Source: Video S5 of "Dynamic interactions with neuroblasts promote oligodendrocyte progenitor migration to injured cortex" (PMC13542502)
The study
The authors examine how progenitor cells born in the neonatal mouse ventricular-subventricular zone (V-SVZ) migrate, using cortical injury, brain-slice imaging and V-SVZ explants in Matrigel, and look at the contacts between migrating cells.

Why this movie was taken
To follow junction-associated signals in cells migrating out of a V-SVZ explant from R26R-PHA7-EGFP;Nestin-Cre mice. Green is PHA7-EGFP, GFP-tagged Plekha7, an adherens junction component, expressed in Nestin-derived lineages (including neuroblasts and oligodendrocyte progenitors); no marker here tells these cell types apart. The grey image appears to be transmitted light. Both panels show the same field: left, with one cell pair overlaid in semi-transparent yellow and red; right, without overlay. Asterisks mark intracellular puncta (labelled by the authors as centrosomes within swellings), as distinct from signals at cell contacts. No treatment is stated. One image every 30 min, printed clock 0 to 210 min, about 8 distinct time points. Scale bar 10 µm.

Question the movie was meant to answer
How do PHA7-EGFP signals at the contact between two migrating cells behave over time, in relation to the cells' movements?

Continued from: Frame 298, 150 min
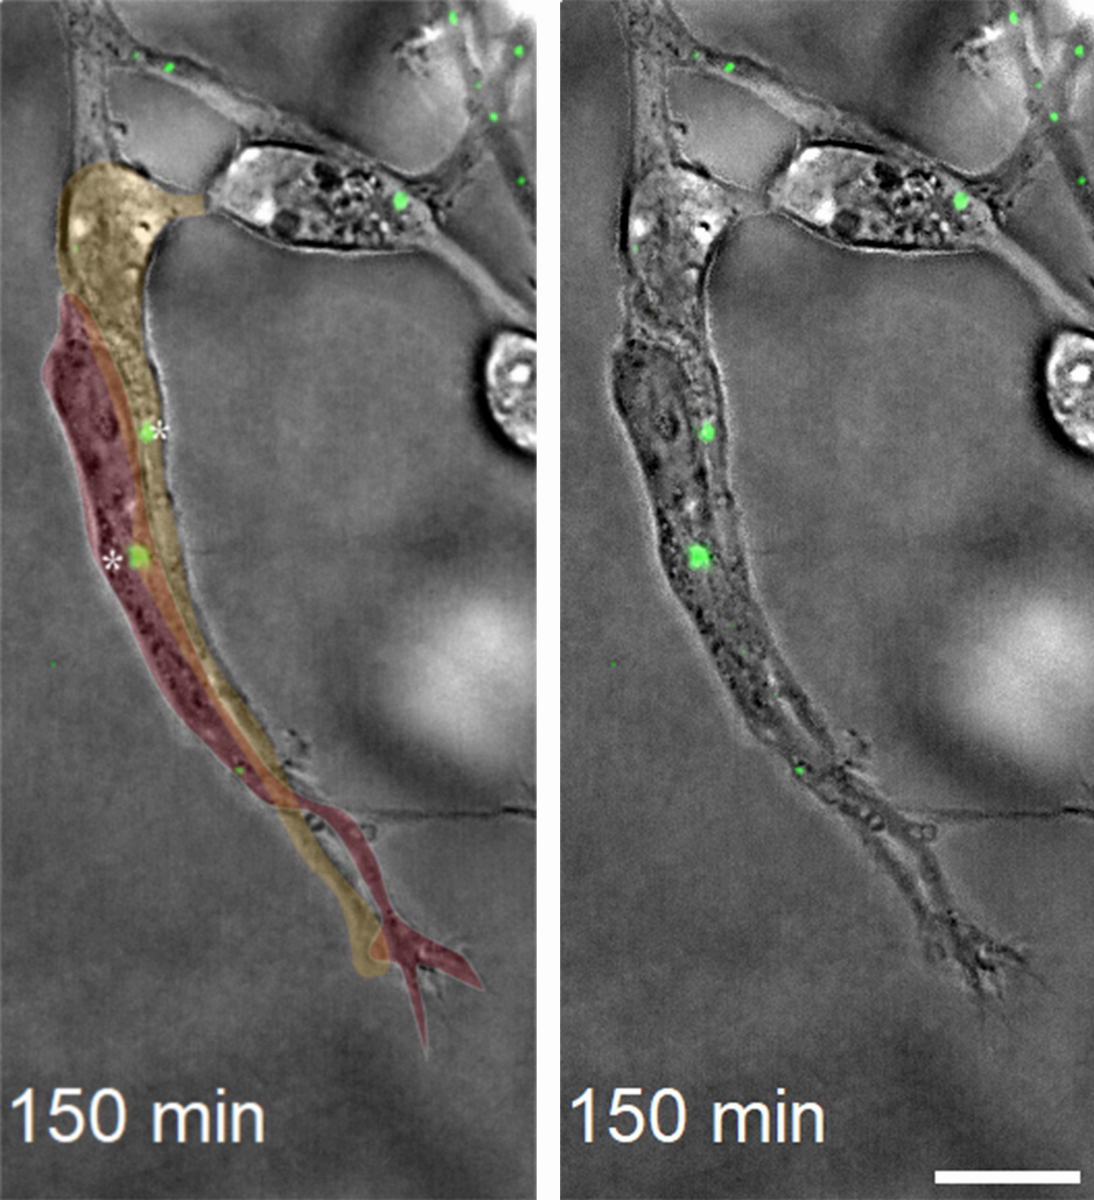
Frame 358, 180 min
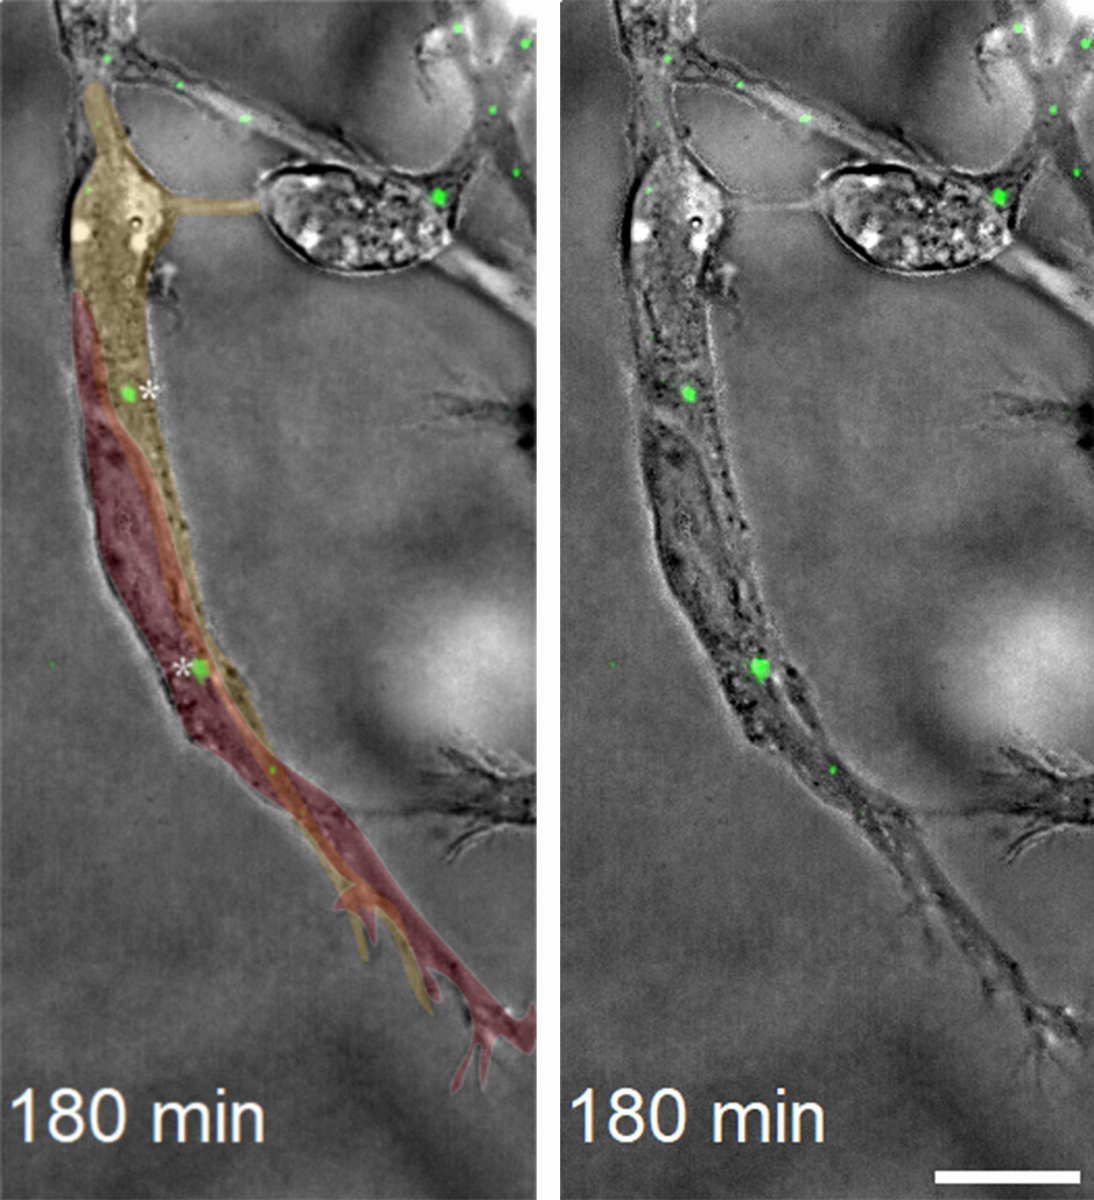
The red cell has made its second jump while the yellow soma stays in place. Its centrosome-associated punctum has advanced about 9 µm and its nucleus about 7 µm, after an interval spent mainly extending its process, while a thin tail still clings to the yellow cell. The yellow punctum has instead slipped back about 3 µm, and granular cytoplasm now fills the base of the process behind it. Backward traction from the red cell could cause that slip, but so could the yellow cell's own cytoskeletal recoil. Its stalk to the neighbour has thinned and lengthened as the neighbour moved away, so this stretching does not show that the link is restraining the yellow cell; its rear is also drawn out along the chain behind it.

A small PHA7-EGFP punctum remains on the shared border, only about 2 µm from the earlier one, as the red centrosome closes to 9 µm behind it. It may mark a retained contact, though turnover is possible. Unlike the first jump, this one begins and ends with little contact signal. Farther forward, the gap between the processes has closed into a tight bundle and the red tip has extended about 6 µm, to the edge of the field, without a bright junctional cluster.

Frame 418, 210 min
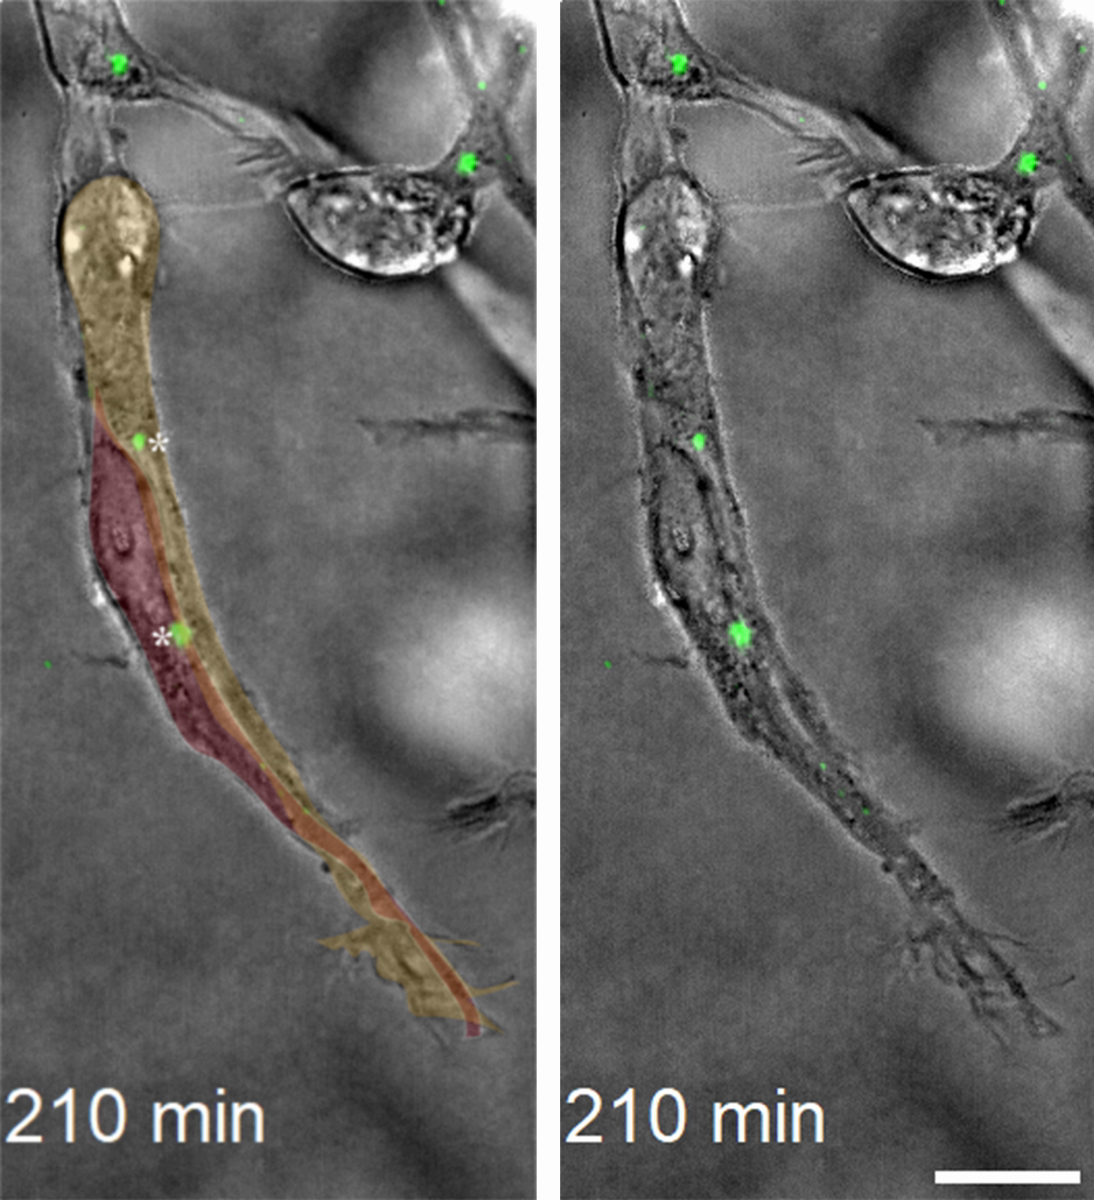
The red cell has entered its post-jump rest while the yellow cell readies again. The red tail has come off the yellow soma's side, its end drawing in about 7 µm, and the nucleus creeps only about 1 µm as its centrosome-associated punctum slips back 2–3 µm toward it. The yellow punctum advances 3–4 µm, but its soma hardly moves. The two puncta have thus converged by about 6 µm; mutual traction is possible, though independent cytoskeletal cycles would look the same. A follower's granular swelling, with a bright PHA7-EGFP punctum that is probably its centrosome-associated pool, has come within about 8 µm of the yellow soma along the chain.

At the front, the red tip has withdrawn 2–4 µm and lost its splay, and a broad splay assigned to the yellow cell surrounds it, probably renewing its grip on the matrix, although ownership in this tight bundle is uncertain.

The single contact punctum has dimmed almost in place, and two more faint PHA7-EGFP puncta lie ahead of it, forming a sparse row 11–15 µm ahead of the red centrosome. This may be the start of new contact assembly after the jump, but the total signal has not risen. Across the movie, contact puncta were lost during the red cell's first jump and rebuilt afterward, a sequence the second jump has not clearly repeated.

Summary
Two V-SVZ progenitors migrate as a bundle, and each shows parts of a saltatory cycle: a process extends, the centrosome-associated punctum moves forward, and the soma follows. The cells share a track unequally. The red cell starts beside its partner (0 min), sends its punctum forward (30 min), jumps (60 min), pauses (90 min) and creeps (120–150 min) while its process extends. It jumps again by 180 min and frees its tail by 210 min. Its nucleus travels about 25 µm. The yellow soma advances only about 6 µm and never clearly jumps, although its punctum repeatedly shifts forward and back. It may serve as a track or anchor.

PHA7-EGFP gathers along the shared processes and disperses. A compact distal cluster (0 min) becomes a row (30 min), gives way to fewer, smaller puncta nearer the red centrosome (60 min), returns as a bright cluster within about 1 µm of where the first one stood (90 min), then dims (120 min) and dwindles to one or a few faint puncta (150–210 min), less than a tenth of the starting contact signal. The centrosome-associated puncta keep roughly two thirds of their signal over the same time, so bleaching alone does not explain this; a shift out of focus at the contact is not excluded. The processes stay bundled for most of their length but part near their tips at 90 and 150 min.

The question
The movie answers this partly. PHA7-EGFP at the contact is dynamic: clusters, rows and isolated puncta change within 30 min, and few stay in place from one image to the next. By contrast, the same study's ependymal control keeps its linear PHA7-EGFP network recognisable for more than 8 h. The first cycle gives the clearest link to movement: existing contact puncta are lost as the red cell jumps (30–60 min), and a new bright cluster forms after its soma has arrived (90 min). The second cycle does not clearly repeat this. The 90-min cluster fades while the red cell only creeps, little signal is left when it jumps again (150–180 min), and only faint puncta are present 30 min later. Loss during advance and rebuilding afterward is therefore supported by one jump, not shown as a fixed rule. One pair at 30-min sampling cannot separate sliding, transport and turnover, and shows neither force nor adhesive strength.

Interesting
1. The red cell's centrosome-associated punctum is about twice as large as the yellow cell's in every image, and red is the faster cell. More Plekha7 there could support microtubule organisation or supply junctions. Confidence is high for the difference in this pair and low for its meaning. Test: co-image a centrosome marker, measure many pairs, and deplete Plekha7 in one cell.

2. The red process, as outlined, forks at 120 min, and by 150 min only the branch nearer its partner remains, meeting the partner again at the tip. Contact could stabilise branches and guide direction. Confidence is low, because process ownership is uncertain and the two processes part along the way. Test: label the two cells with different membrane markers, image every 1–2 min, and block N-cadherin.

3. The yellow soma's stalk to a neighbour appears at 150 min and survives as a thin thread at 210 min. It could be a restraining tether or a passive residue. Confidence is high that it stretches and low that it restrains. Test: cut it with a laser and look for recoil or a soma jump.

